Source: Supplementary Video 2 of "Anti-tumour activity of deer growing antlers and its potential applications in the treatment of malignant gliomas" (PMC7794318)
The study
The authors test water-soluble extract of deer antler velvet (DAV) on cultured human glioblastoma lines and non-cancerous lines, in assays of viability, colony formation, migration, cell cycle and cell death.

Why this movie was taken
It belongs to the scratch assay, which follows how a cell population moves. T98G (glioblastoma) or HACAT (non-cancerous keratinocyte) cells were grown to one day past confluence, scratched with a p200 pipette tip, washed, and kept in 0.5% serum medium alone (control), with DAV at 1 mg/mL, or with EGF at 10 ng/mL. The file does not say which line or treatment this is; the sheet-like look of the cells suggests HACAT, but this is unsure. One panel, grey transmitted light (633 nm laser, 10x objective), no fluorescent marker. The vertical cell-free band in the first frame is the scratch. The methods give one image every 30 min for 15 h and 2.07 µm per pixel; no clock or scale bar is printed.

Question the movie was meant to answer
How do the gap and the cell sheets on either side of it behave over time, and is the rate of any change constant?

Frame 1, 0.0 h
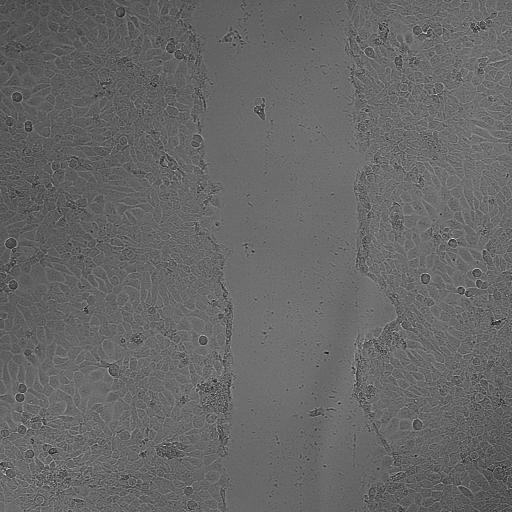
Two confluent sheets of adherent cells, probably HACAT keratinocytes given how tightly they pack, face each other across a strip of bare substrate left by the pipette tip. In such epithelia, cadherin junctions tie neighbours together and integrins grip the dish. Removing neighbours typically frees margin cells to polarise, extend Rac- and actin-driven lamellipodia and pull on followers, while damage signals and EGF-receptor activity spread backward. The assay asks how fast this collective response covers the gap; 0.5% serum limits, but does not abolish, division's contribution.

At this moment the sheets look freshly injured rather than migratory. The gap spans somewhat more than a quarter of the field, and its margins are rough, dark and granular, consistent with crushed or peeled-back cells and debris; no broad lamellipodia are resolved. One margin has a deep bay where a patch of sheet was probably torn away, so closure distance varies along the wound. Behind the margins, cells remain packed as polygons and spindles. The scattered round, refractile cells could be mitotic or detaching and dying, which one frame cannot settle. Small clumps stranded in the gap are probably scratch remnants. Neither treatment nor speed can be inferred yet.

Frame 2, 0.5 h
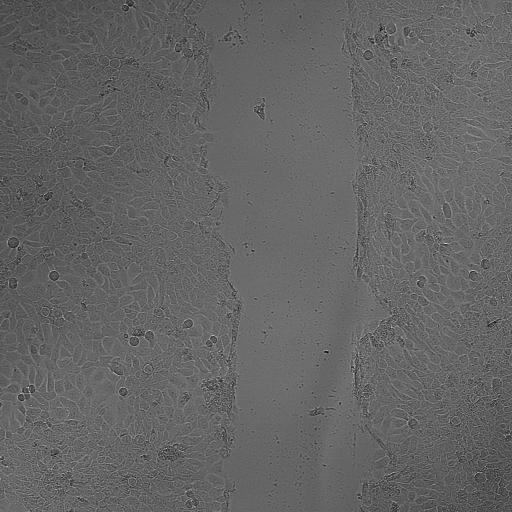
The sheets have begun to close the gap within half an hour, and they move as wholes rather than from the edge alone. Most of the left margin has advanced by about half a cell width, roughly 10 µm, while clumps stranded on the bare substrate stayed put, so this is tissue movement rather than stage drift. Left tissue almost 400 µm behind the margin shifts woundward by a similar distance, apart from slower patches low in the sheet. On the opposite side the interior also shifts about 10 µm, yet the straight margin hardly moves, so tissue already crowds toward that edge while cells start to fill its bay. Motion this prompt and deep is hard to ascribe to leaders alone: a compressed sheet relaxing after the scratch, or cells already motile throughout, could explain it. In other work, confluent HaCaT sheets restimulated with serum migrate coordinately without any wound edge (PMC6131553). Thin fringes project beyond the dark border in places, probably early lamellipodia.

The earlier question about round cells is partly settled: several singles, including one just behind the left margin, now appear as pairs, most likely divisions, while new cells have rounded up. Their daughters add few cells this quickly, so migration or spreading better explains the advance. One interval cannot show whether speed is constant.

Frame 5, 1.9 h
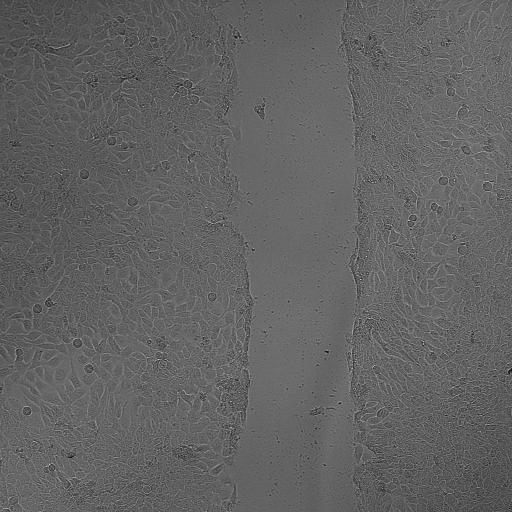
The sheets are closing by collective advance, and the wound is straightening as it narrows, by roughly a fifth with the filled bays counted. The right margin's bays filled quickly, the deep one mostly by 1.0 h, while its straight stretches barely moved. Concave edges in other epithelia can close through an actomyosin cable as well as lamellipodial crawling. Cells behind the former bay now elongate toward the gap, favouring directed movement, though neither actin structure can be identified here.

The interior is speeding up and now clearly outruns the margins. Deep left tissue reaches about 35 µm/h, nearly twice the pace of its edge; behind the right margin the difference is several-fold, because that edge scarcely advances. Tissue is therefore converging on both edges, most simply through followers that crawl by themselves or are pushed by crowding, with the edge perhaps restrained. A granular patch low in the left sheet is a local exception, lagging slightly behind the margin. Speed also varies along the edge: the lower left margin slows after 1.0 h, while the upper left keeps advancing and has reached a stranded clump.

Round cells became pairs and then flattened within about an hour, supporting mitosis. Division continues, but coordinated displacement explains the closure better.

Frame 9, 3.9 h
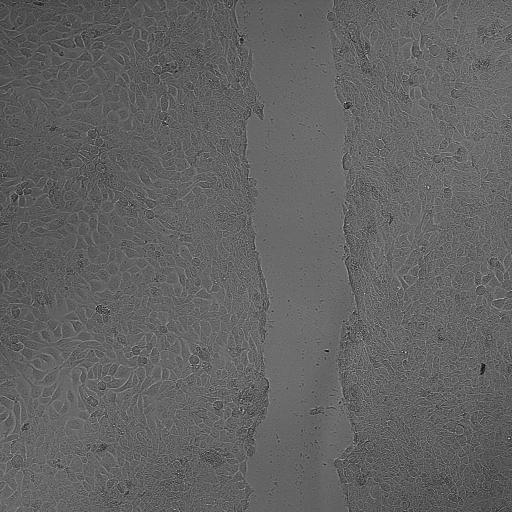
The sheets keep closing the wound at a similar average pace: it loses nearly another fifth of its original width in two hours, close to the earlier rate once bay filling is set aside. The left margin now advances almost evenly, its lower part having resumed, and covers nearly twice the distance of the right. On the right, a low stretch runs ahead as a blunt tongue from about 2.4 h, beside a margin cell that rounds and becomes a pair by 2.9 h, while the stretch just above it stays put until 3.4 h; local speed still varies. The stranded clump stays put until the left sheet meets it by 3.4 h.

Convergence of the interior on the edges strengthens. Deep left tissue now moves at about 45 µm/h, some two and a half times as fast as its margin, and deep right tissue about four times as fast as its own. A granular, probably dying cell and nearby rounded cells, one of which divides by 2.4 h, are carried along in the left stream; a dark particle on the right drifts woundward similarly. Cells at the edge look finely packed, as expected when followers arrive faster than the edge retreats. This again suggests active follower crawling or crowding pressure, with the margin perhaps restrained by an actin cable, rather than leaders simply towing the sheet.

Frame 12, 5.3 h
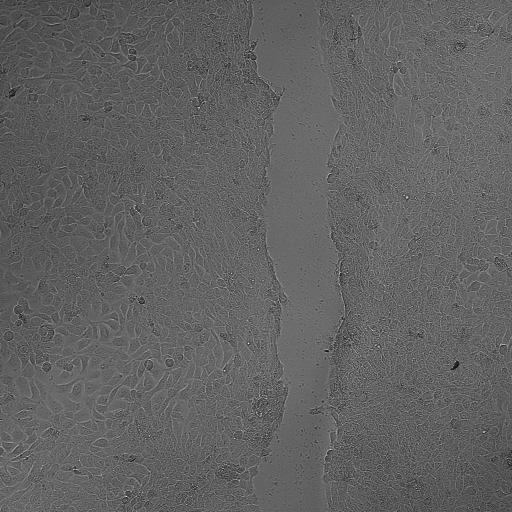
The sheets are closing faster: the gap loses about a third of its remaining width in 1.4 h, roughly a third more per hour than before, and about 60% of the original wound is now covered. The extra speed comes largely from the right sheet, which now advances nearly as far as the left, still in local steps. Its margin has almost reached a particle that has stayed fixed on the substrate, so this is tissue movement, not stage drift.

The stranded clump, immobile until the left sheet met it, now travels at the tip of a blunt projection, so it has probably been gripped or incorporated. Another pointed projection persists lower on that margin, perhaps a leader cell.

Interior tissue still outpaces both margins, roughly twofold, so convergence is a property of both sheets. The interior itself, however, is no faster than in the previous interval and eases slightly deep in the right sheet. The acceleration therefore belongs to the margins, which are catching up with followers already moving at full speed: crowded cells may be pushing harder on the edge, or a restraint there may be giving way. Rounded cells remain too sparse to account for it by division.

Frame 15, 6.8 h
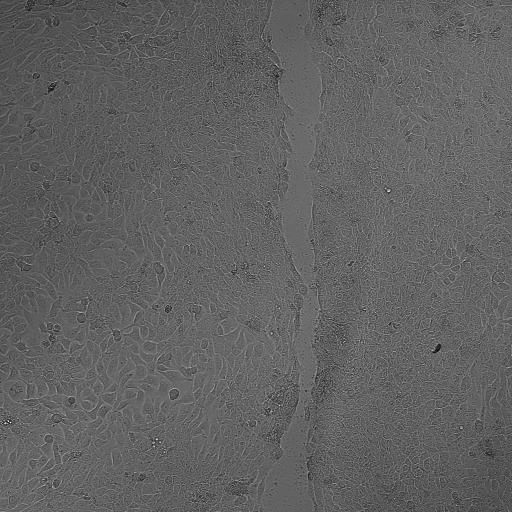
The sheets speed up again: the gap loses roughly half its remaining width in 1.5 h, about a quarter faster than in the previous interval, leaving somewhat under a fifth of the original wound. Closure quickens slightly within the interval, so neither sheet has yet slowed as the other approaches. Both margins now contribute about equally.

The convergence pattern changes on one side. In the right sheet, tissue now moves woundward hardly faster than the margin, so the edge has caught up with its followers. That could reflect weaker edge restraint or stronger margin crawling, and would help explain the acceleration. In the left sheet, deep cells still move nearly twice as far as the edge, and in its lower part the interior stream now turns down along the wound as well as toward it, as might happen where tissue ahead is too crowded to accept more.

A stranded clump stays fixed until the right sheet reaches it by 5.8 h, then travels with the margin, as happened on the left. The lower left projection nearly bridges the gap, with contact unresolved. Interior divisions continue but remain sparse.

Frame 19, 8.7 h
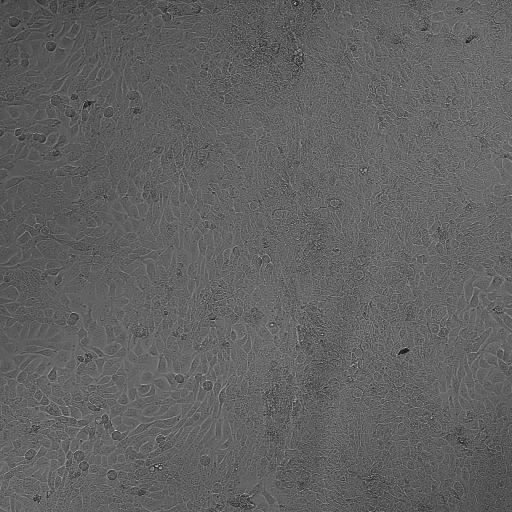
The two sheets meet and fuse into a nearly continuous layer. They do not brake beforehand: the remaining gap roughly halves by 7.3 h, at a pace at least equal to the previous interval. Contact is established by then at the lower left projection, supporting its role as a bridge, and closure spreads along the wound. By 7.7 h only a slit above and a wedge at the lower end remain; by 8.2 h most of the slit has become a seam, which then fades. A small, possibly bare pocket persists in the wedge. New cadherin junctions probably join the margins, but are not resolved here.

Fusion does not stop the flow. Deep left tissue keeps its speed, near 40 µm/h, and deep right tissue hardly slows, while cells beside the seam lose much of theirs and left cells next to its lower part come almost to rest. Tissue thus still converges on the closed seam, and braking starts at the contact rather than throughout the sheets. That favours follower crawling or crowding pressure over towing by leaders. Some lower left cells drift along the wound instead.

Rounded cells look more numerous in the left interior, where cells are broad; stretch-promoted division is a possibility, but rounding alone is ambiguous.

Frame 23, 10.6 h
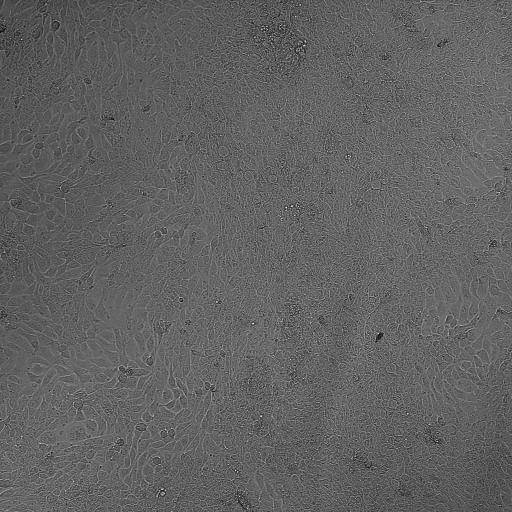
The healed layer keeps flowing after closure, but left tissue next to the seam has turned round, and the turn is spreading back into the left sheet. In the lower half cells left of the seam already drift leftward early in the interval; by its end the upper half does the same, and the line where opposing streams meet lies about 250 µm inside the left sheet. Cells farther left still crawl woundward with only a modest loss of speed. In the right sheet a dark tracer moves woundward at every step while losing about a third of its speed. The flow is therefore being braked and turned from the join outward rather than fading everywhere, as contact inhibition, crowding or a push across the new contacts might do; none of these is visible directly.

The sheets are not a symmetric head-on pair. The right sheet goes on moving leftward through the join, so it probably pushes its neighbour back. Tissue near the seam also moves up the wound while lower left cells move down it, a shear across the layer. Cells just left of the seam lie parallel to it, as compression would produce.

Many rounded left cells have flattened or become pairs, supporting mitosis. Broad cells in the right interior also show rounding and a new pair, consistent with stretch-promoted division. Whether the lower wedge is fully covered remains unclear.

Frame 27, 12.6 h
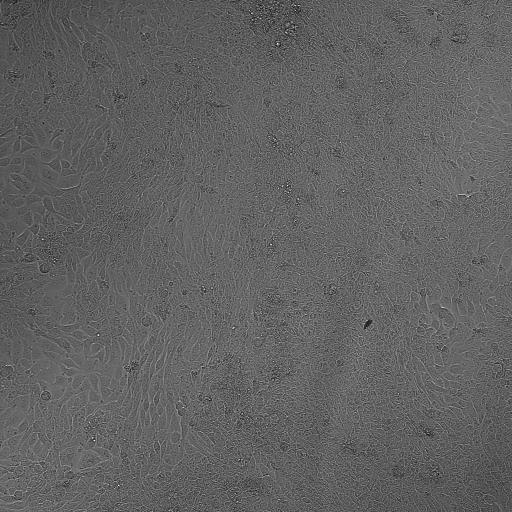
The healed layer is being redirected: the reversal keeps sweeping through the left sheet, in both halves. Behind it the right sheet, the seam and the left tissue next to it all drift leftward at roughly 10-20 µm/h; ahead of it cells at the far left still move toward the seam. The meeting line now lies more than 300 µm inside the left sheet and retreats about three times faster than the cells themselves move, so cells turn round in succession rather than simply being carried along. A dark cell cluster shows this, moving toward the seam until about 11.6 h, then backing up. In other epithelia velocity waves travel backward from an advancing front, and similar waves are reported in colliding sheets (PMC5990758); whether this is one is a guess.

The right sheet's dark tracer travels less far than the seam, so tissue there no longer converges. The right sheet probably pushes, but left cells behind the turn move faster than it does, so some may crawl or relax backward themselves. Between the streams left cells lie in a broader band parallel to the seam, as compression would produce.

Shear persists and widens: upward flow now includes left tissue well away from the seam, while some lower left cells still move down.

Fewer cells are rounded, and many have flattened, so divisions probably contribute less now. No clear bare pocket remains in the lower wedge.

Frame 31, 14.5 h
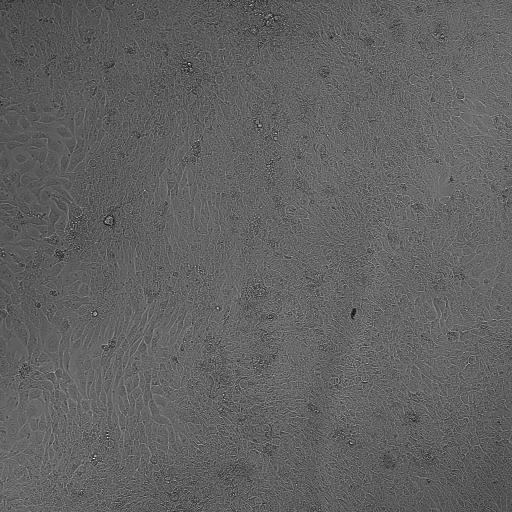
The healed layer stays closed, but its cells keep rearranging as the reversal approaches the far edge of the left sheet. A bright spot in the lower left moves toward the seam at first, then reverses by about 14 h, while a neighbouring dark cluster accelerates away from it. The right sheet's dark tracer loses about half its leftward speed midway, whereas a spot just left of the seam holds its pace, so pushing from the right is not the whole explanation; left cells probably also crawl or relax backward.

At the far left, a granular patch still moves toward the seam, but that stream is weakening and narrows to little more than a strip by 14.5 h. Opposing streams converge there while a streak beneath the closed wound keeps its place, so stage drift cannot explain the motion. Between the streams a cell stays rounded for over an hour, perhaps in delayed mitosis or extruding from compressed tissue; in other epithelia crowding does trigger extrusion of live cells (PMC12571905).

Most of the left tissue now moves up the former wound as well as away from it, including parts of the lower left that had been descending. Overall, closure accelerated until contact; afterwards flow weakened unevenly and turned, as expected of a crowded yet still fluid epithelium.

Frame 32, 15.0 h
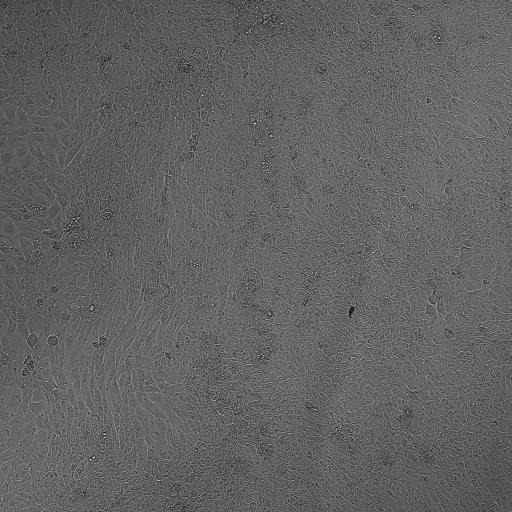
The healed layer stays closed and its cells keep exchanging places, with the leftward flow still spreading through the left sheet. The bright spot just left of the seam moves about twice as far as the right sheet's dark tracer, and a dark cluster deeper in moves farther still. This gradient again suggests that left cells crawl or relax backward rather than simply being pushed. Nearer the far left, a granular cluster shifts slightly toward the seam, so the opposing streams persist locally. Much left tissue moves up, and the lowest part has almost stopped descending.

Two cells between those streams have newly rounded, probably entering mitosis, though extrusion is possible. The long-rounded cell has lost its refractile outline and looks granular, without a clear daughter pair, so its fate is open.

Over the movie, closure was not constant: it accelerated until the sheets met, then gave way to slower, redirected flow. Without a paired control, that speed cannot be credited to DAV or EGF.

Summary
Two confluent, probably keratinocyte, sheets covered a scratch by coordinated migration. In other epithelia, loss of neighbours triggers lamellipodial crawling, and cadherin junctions coordinate the cells; neither was resolved here. By 0.5 h tissue deep in both sheets was already shifting woundward, and by 1.9 h the torn bays had mostly filled and the interior clearly outran the margins, so cells packed toward the wound. By 3.9 h roughly 60% of the gap remained, and at 5.3 h about 40%. The right margin then caught up with its followers and with the left margin, and somewhat under a fifth of the gap remained at 6.8 h. First contact came at about 7.3 h at a pointed projection, and most of the wound was a seam by 8.2 h, with a small wedge uncertain for longer. The joined layer kept flowing: the right sheet went on moving leftward, and a reversal of flow swept from the seam back through the left sheet, reaching its far edge by about 14.5 to 15.0 h, with shear along the join. Sparse rounded cells became pairs, most likely dividing, but were too few to explain closure.

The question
The movie answers clearly for this wound: the gap closed completely or nearly so, and its rate was not constant. From a mean width near 300 µm, the first two hours removed about a fifth, including a quick start as bays filled. Closure then ran at roughly 10% of the original width per hour to 3.9 h, 13% per hour to 5.3 h and 16% per hour to 6.8 h, about 28, 38 and 47 µm per hour. It showed no slowing before contact at 7.3 h. Margins also advanced locally in steps, with the left leading until about 4 h. After closure, flow continued, weaker in the right sheet and redirected in the left. The widths come from one field. Two companion scratches with similar starting gaps, their conditions also unlabelled, behaved differently: one closed by about 11 h, the other was still about 40% open at 15 h. The mechanism is only partly answered, and no effect of DAV or EGF can be inferred.

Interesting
First, deep tissue moved faster than the margin almost from the start, and the later acceleration belonged to the margins while the interior held its speed. In spreading MDCK sheets speed usually falls with distance from the front (PMC5990758), the opposite of this pattern. Followers may crawl actively or relieve crowding while an actin cable restrains the edge. I am confident of the convergence, but not of its cause. Traction-force and actin imaging, with laser cuts at or behind the margin, could separate these.

Second, after closure the reversal travelled back through the left sheet at roughly 75 µm per hour, several times faster than the cells themselves moved, and left cells lay parallel to the join. The right sheet may push, while left cells turn, crawl or relax backward in succession, perhaps as a mechanical wave. The reversal is well supported; its cause is a guess. Stress microscopy and closures between sheets of unequal density would test it.

Third, rounded cells and new pairs appeared in broad-celled interior regions, notably from 8.7 to 10.6 h, consistent with stretch-promoted division. My confidence is low, since rounding can precede extrusion. A nuclear and cell-cycle reporter, with cell area tracked and Piezo1 inhibited, would test it.

